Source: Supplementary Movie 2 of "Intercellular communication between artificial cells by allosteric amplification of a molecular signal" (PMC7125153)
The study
The authors build giant lipid vesicles as artificial cells; there are no living cells. Senders contain apyrase, an enzyme that converts ATP to AMP. Receivers contain glycogen, glycogen phosphorylase b (an enzyme regulated by AMP) and two further enzymes, a cascade designed to make NADH. Alpha-haemolysin pores let small molecules cross the membranes.

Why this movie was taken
It is a zoom of one region of Supplementary Movie 1, in which a 5 mm long channel holds Receivers throughout and a cluster of Senders at one end, and ATP is added to trigger the Senders. Single-panel confocal time-lapse overlay: Sender membranes green (carboxyfluorescein lipid), Receiver membranes red (rhodamine lipid), NADH fluorescence cyan. Where in the channel the zoom lies is not stated. 10 frames, no clock; the methods give 20 to 40 min between images in general, but the interval here is not stated. Scale bar 50 µm.

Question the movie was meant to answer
Does NADH fluorescence in the Receivers change over time when Senders are supplied with ATP, and if so, in which vesicles and where?

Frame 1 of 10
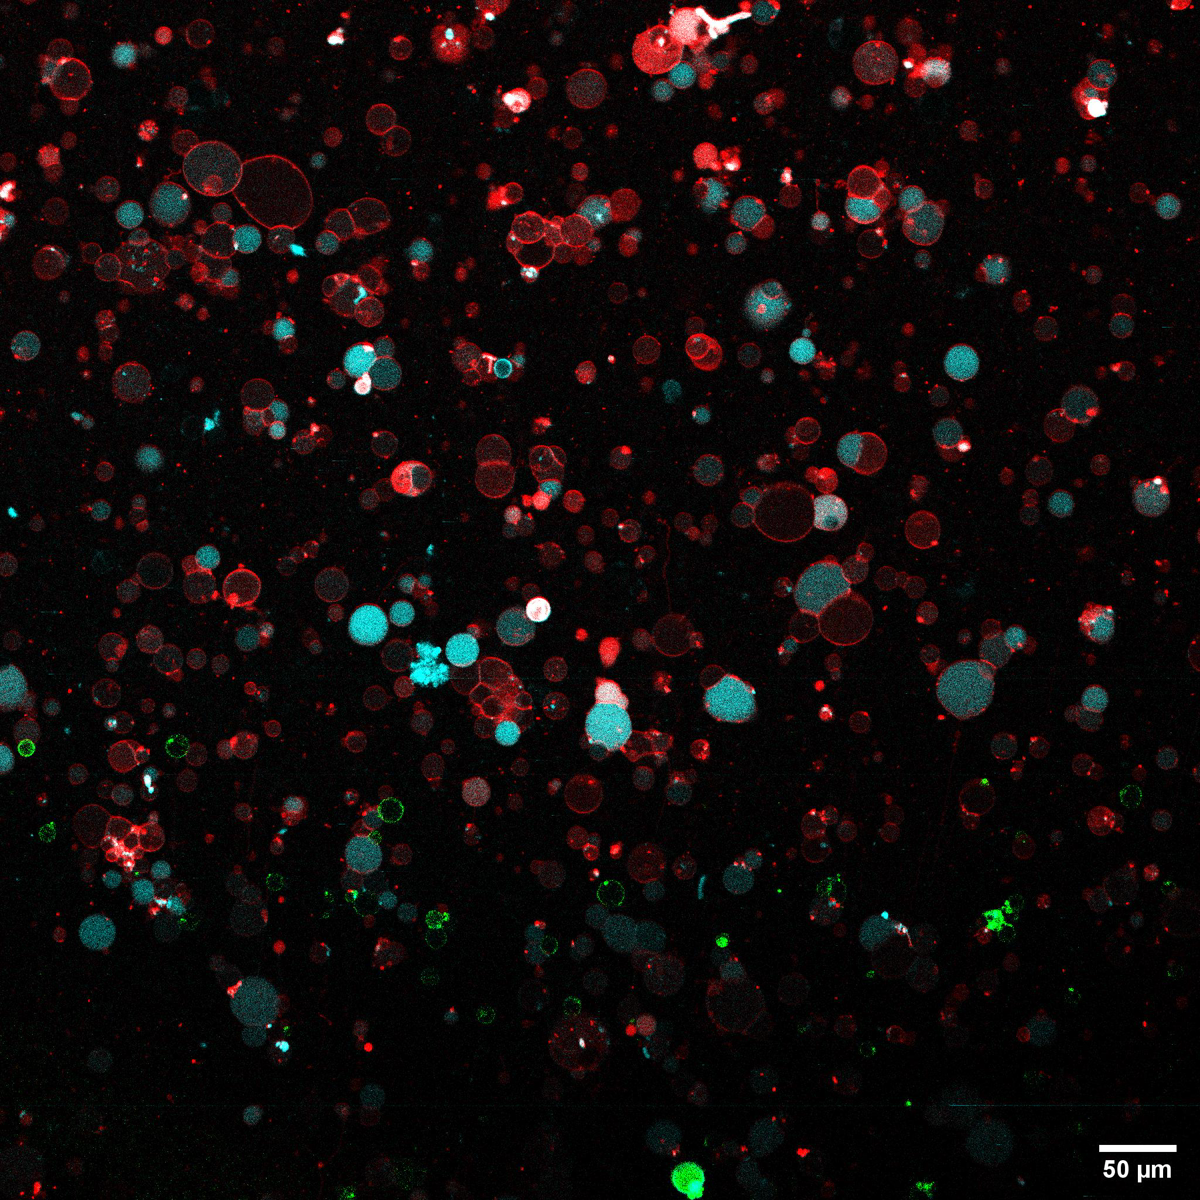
These vesicles form a two-population signalling system with no living cells. Apyrase in the Senders should strip two phosphates from ATP, and the resulting AMP can leave through α-haemolysin pores, diffuse and enter Receivers. There AMP allosterically switches on glycogen phosphorylase b, which releases glucose-1-phosphate from glycogen. The two further enzymes, probably phosphoglucomutase and glucose-6-phosphate dehydrogenase, would then convert it and reduce NAD⁺ to NADH. The experiment asks whether the Senders' AMP can drive this cascade in Receivers, and how far away.

Matching vesicles place this field about 1.0 to 1.8 mm from the Sender end of the whole-channel movie, just beyond the dense Senders, with its lower edge nearest them. Senders show here only below a nearly straight limit, but the wide view of the same region has them scattered throughout, so the blank part is probably a recording gap. Receivers are already unequal: most lumens are nearly dark in the NADH channel, while a minority are filled. In the opening wide image, filled Receivers are likewise commonest at 1 to 2 mm and almost absent beyond 3 mm, so an early response to nearby Senders is likely, with unequal loading, basal phosphorylase activity or background fluorescence as alternatives. Ragged bright clumps and one bright rim are probably aggregated or membrane-bound material. This is the baseline: a later rise in lumens would indicate NADH production.

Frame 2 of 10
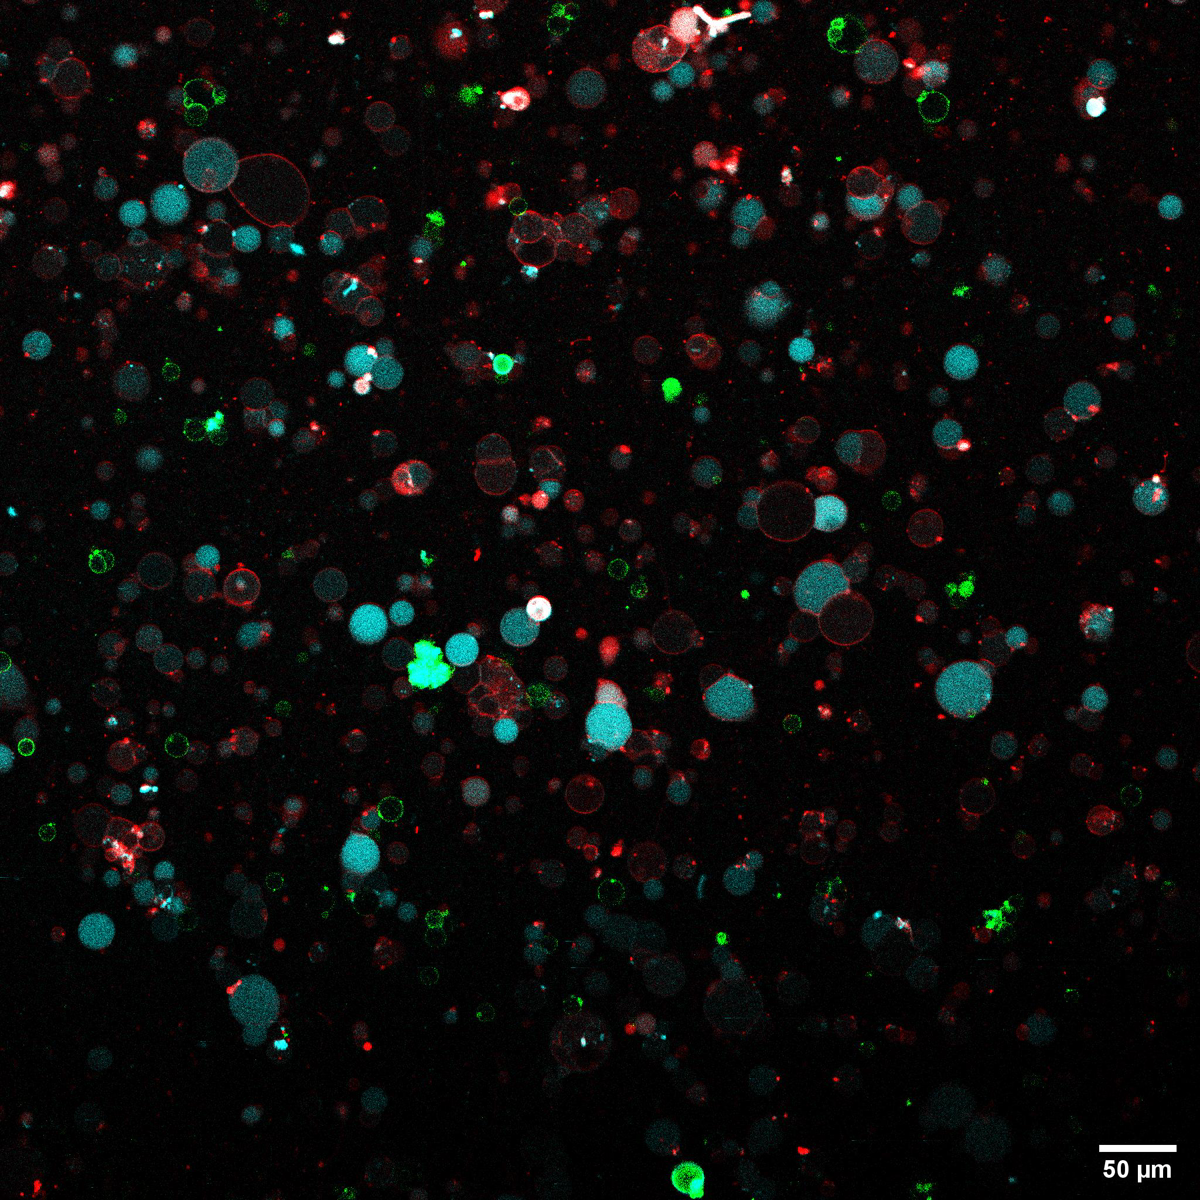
Many Receivers are probably accumulating NADH, as expected if AMP has reached them and activated their phosphorylase. Lumenal signal doubles in the bright member of the largest touching pair and in a medium-sized Receiver nearer the Sender end, and rises by about half in a large Receiver that was already moderately filled. Across the population the dim lumens gain most. Many others barely change, and large dark Receivers stay dark beside brighter ones. Since touching vesicles should see similar AMP, this probably reflects unequal enzyme, cofactor or pore loading.

The most strongly filled Receivers do not all follow. One to the right of the cone-shaped group loses about a quarter of its signal while keeping its outline, and another beside the large Sender clump slips slightly; both may already lose NADH, perhaps through their pores, faster than they make it. Rhodamine dims over the field, probably mainly by bleaching, so small apparent gains in NADH are uncertain. Carboxyfluorescein now marks Senders throughout the field, some exactly where clumps or a rim already stood, so Senders lie close to many Receivers rather than having newly arrived.

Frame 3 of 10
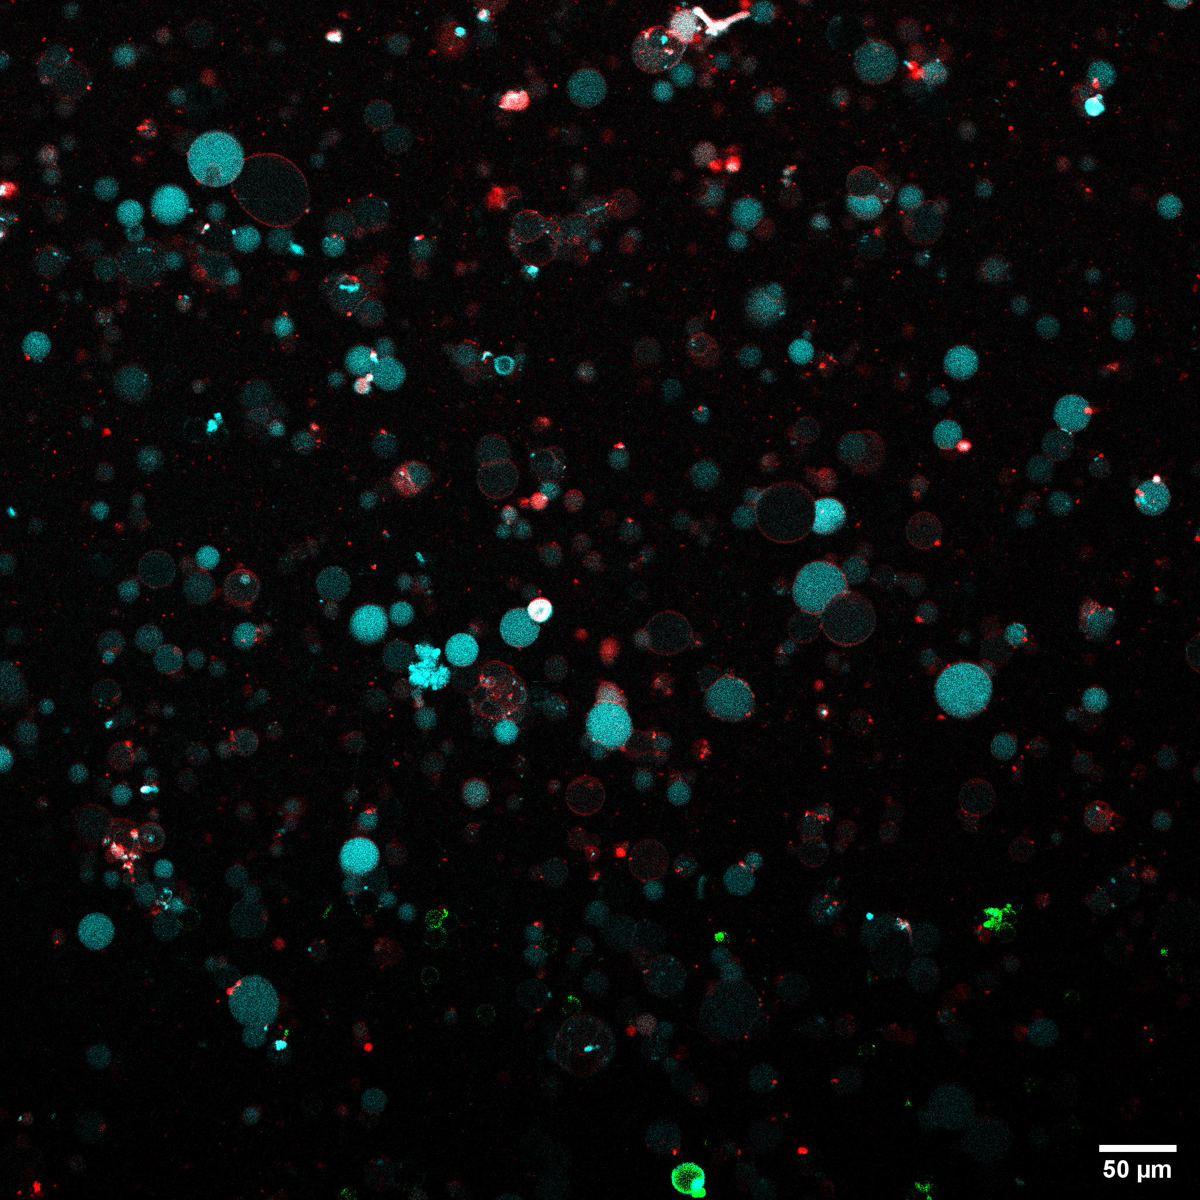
Many Receivers that had begun to fill keep accumulating NADH, as expected if AMP is holding their phosphorylase active. The clearest gain is in the bright member of the largest touching pair, whose signal doubles again, while two large bright Receivers on the right strengthen by about a tenth. Their empty-looking neighbours gain at most a faint haze, and several dim Receivers change little. With small molecules free to pass through pores, this persistent contrast between touching vesicles still favours unequal loading of enzymes, glycogen or pores over local differences in AMP.

Some of the first-filled Receivers are already losing NADH. The one right of the cone-shaped group falls by about a third and is now about half its baseline, and the cone-shaped group's large lumen and the bright Receiver beside the Sender clump each slip by about a tenth. Because their outlines stay and neighbours brighten, loss through pores exceeding synthesis is a likely reason.

The Senders have probably not burst or left. Carboxyfluorescein signal vanishes across most of the field at once, with a nearly straight limit, yet several clumps and one rim-bright vesicle at Sender positions remain in the NADH channel. This is a recording gap, so Sender distance cannot be judged in this frame alone.

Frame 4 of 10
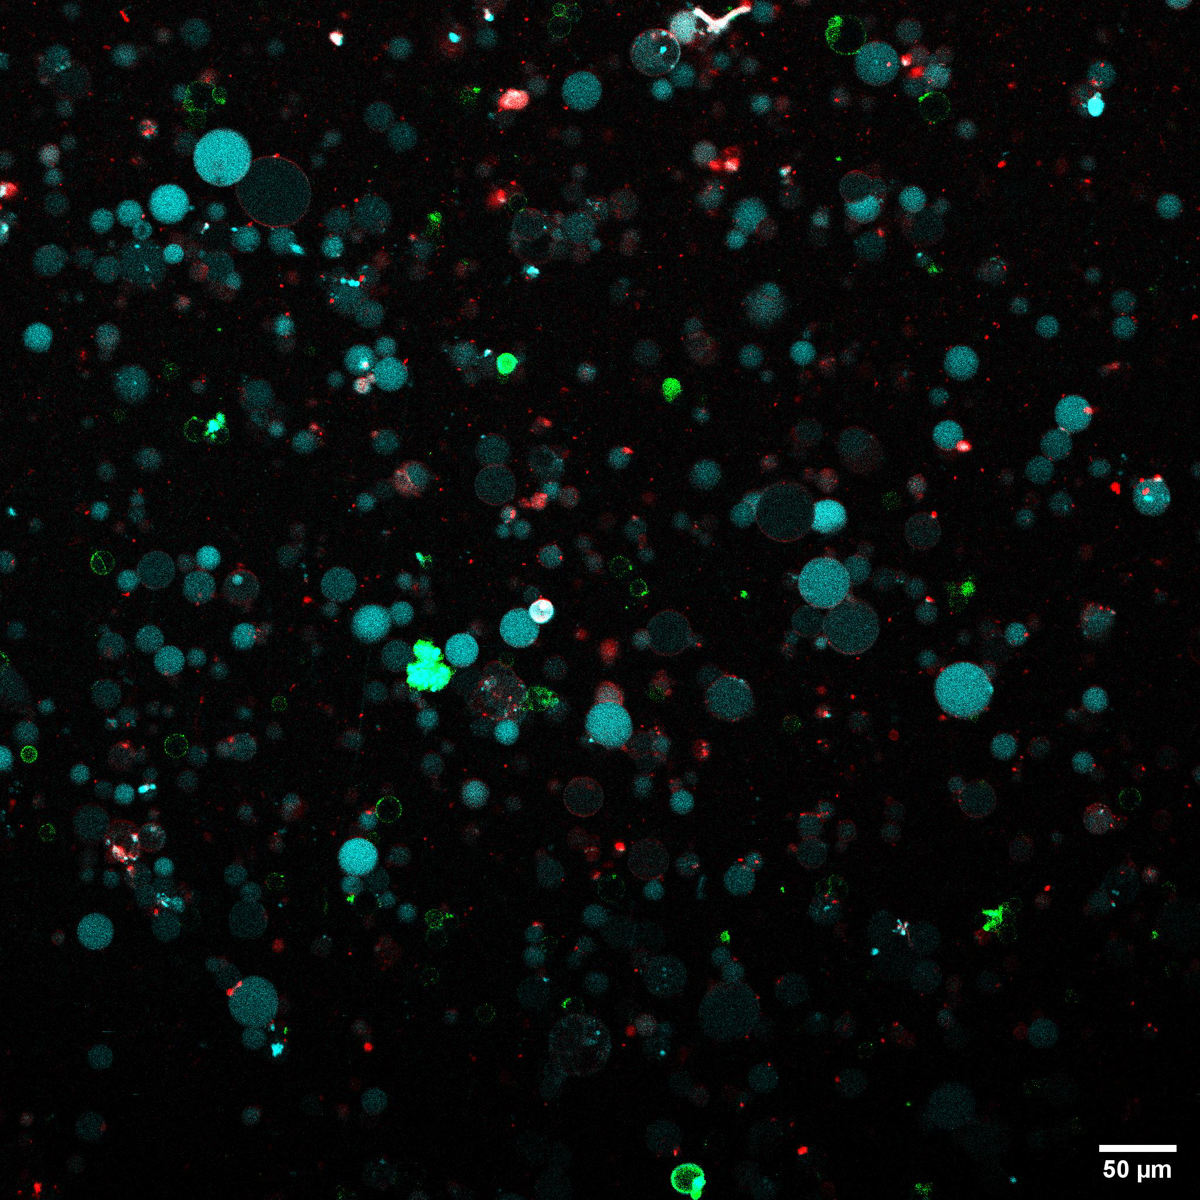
The slower Receivers are now joining the NADH response. Many dim lumens gain signal, typically by about a third, including those crowded below the largest touching pair. The dim partner in the touching pair on the right nearly doubles, and large Receivers that looked empty show a weak haze, so loading probably varies by degree rather than being present or absent. This fits AMP-activated phosphorylase working at different rates in different vesicles. The gaps between vesicles stay dark, which argues against a general background rise.

The bright Receivers no longer behave alike. The bright member of the largest pair still gains about a fifth, a large one on the right has levelled off, and the earliest-filled ones keep fading: the Receiver right of the cone-shaped group drops by another third, the cone's large lumen by a tenth. In these, NADH loss through pores has probably overtaken synthesis, perhaps as glycogen or NAD⁺ runs down. Other structures in the NADH channel stay steady, so weaker illumination is unlikely.

Sender rims and clumps return across the field at positions previously recorded. AMP sources therefore lie near many Receivers, and no spreading front of NADH crosses this field.

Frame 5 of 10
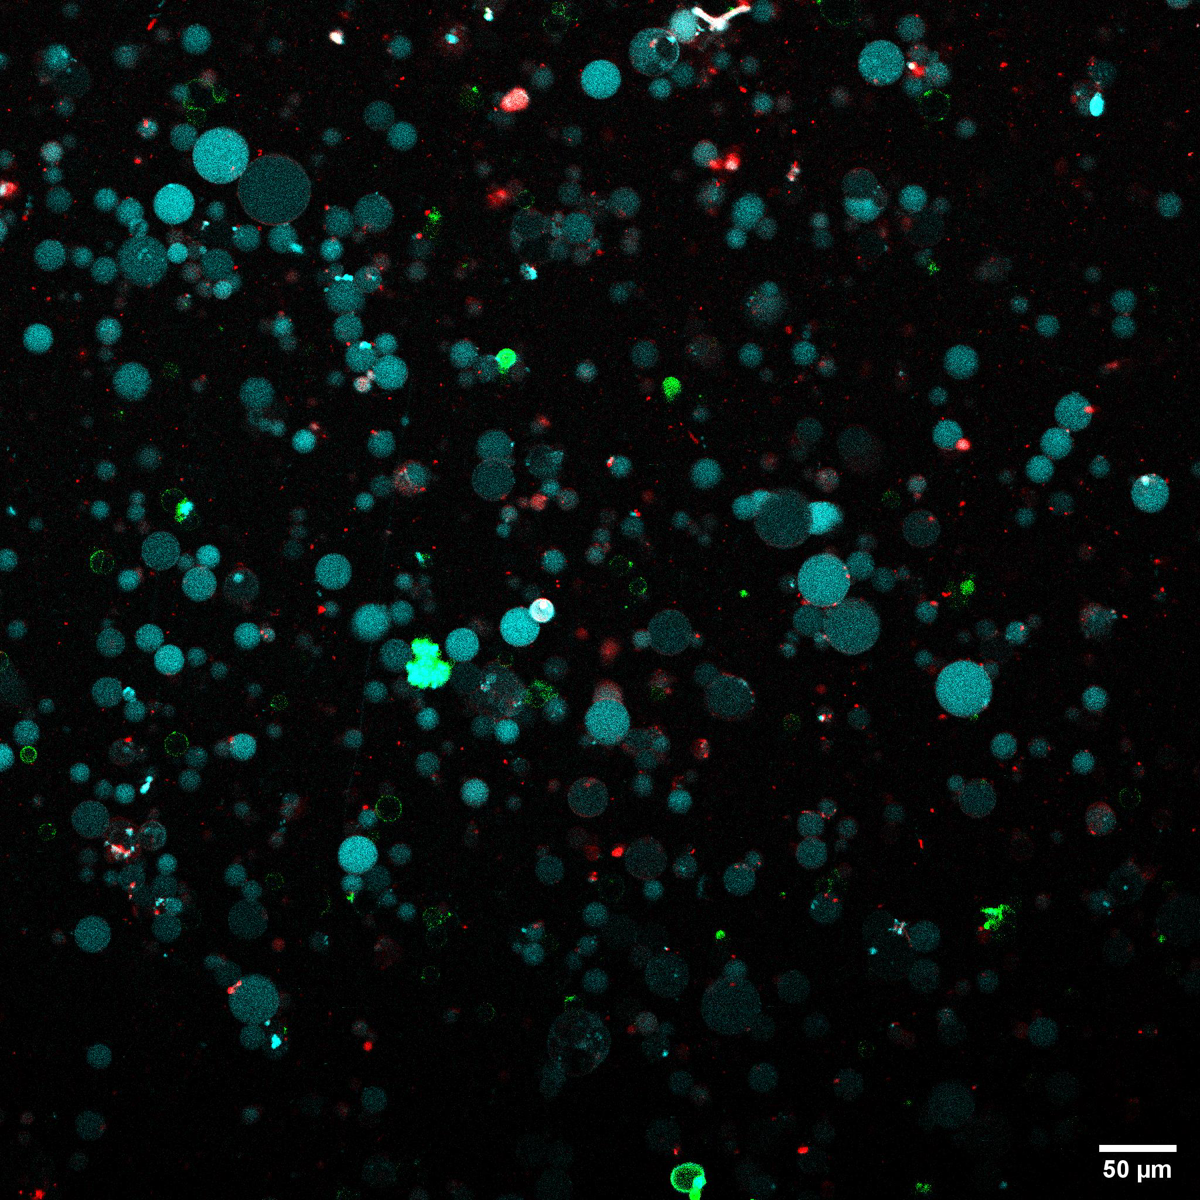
More Receivers are filling with NADH while several early leaders decline, so the differences between vesicles narrow. About half of the lumens gain more than 15 percent, and the large slow Receivers that touch bright partners gain a clear, even haze, close to doubling. This fits AMP-activated phosphorylase still feeding the cascade in slowly loaded vesicles. The bright member of the largest pair has passed its peak and falls by about a tenth, and the cone's large lumen and the bright Receiver beside the Sender clump fall by 13 to 16 percent, while a large one on the right holds. Where signal falls in a vesicle that stays in place and in outline, leakage probably exceeds synthesis. The spaces between stay dark, so any free NADH outside must be dilute.

Receivers toward the Sender end look dimmer, but they gain in the same proportion as the rest. Rhodamine and background also weaken there, so their dimness is probably optical rather than a lack of AMP. The rise does not centre on the large Sender clump, whose neighbours gain no more than others. Some vesicles shift, including a Sender cluster displaced by roughly 50 µm, probably by passive drift.

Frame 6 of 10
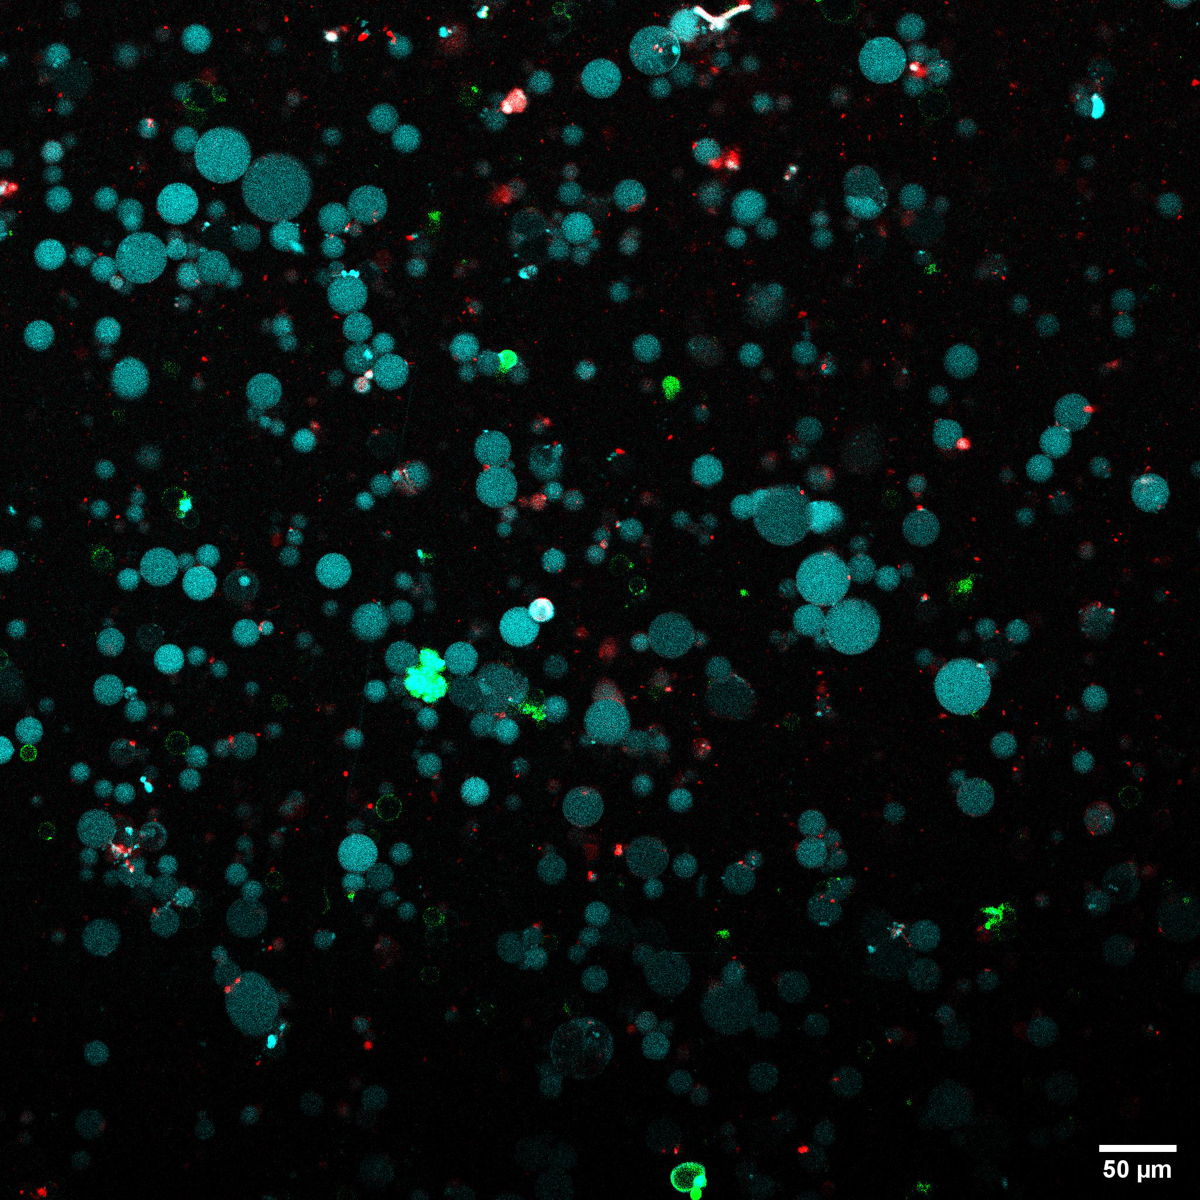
The slower Receivers keep making NADH and are catching up with the early leaders, as expected if AMP-activated phosphorylase is still feeding the cascade. The slow member of the largest pair nearly doubles, as does the lower of the stacked pair above the Sender clump, and the once empty-looking large vesicle right of centre rises by more than half. Many early leaders lose NADH meanwhile: the bright member of the largest pair and the cone's large lumen drop by about an eighth, and the Receiver right of the cone by a quarter, to about a fifth of its baseline. Others on the right hold steady or still gain. Convergence therefore comes from both ends, late synthesis and early loss, so unequal loading and unequal leakage probably both shape what a Receiver holds.

The spaces between vesicles remain dark, so lumens keep far more NADH signal than the bath despite the pores; slow leakage or enzyme-bound NADH could explain this. Receivers near the Sender end remain dim in absolute terms but rise in step with the rest. They are bright in the whole-channel movie, so uneven illumination here is a better reading than weaker AMP supply.

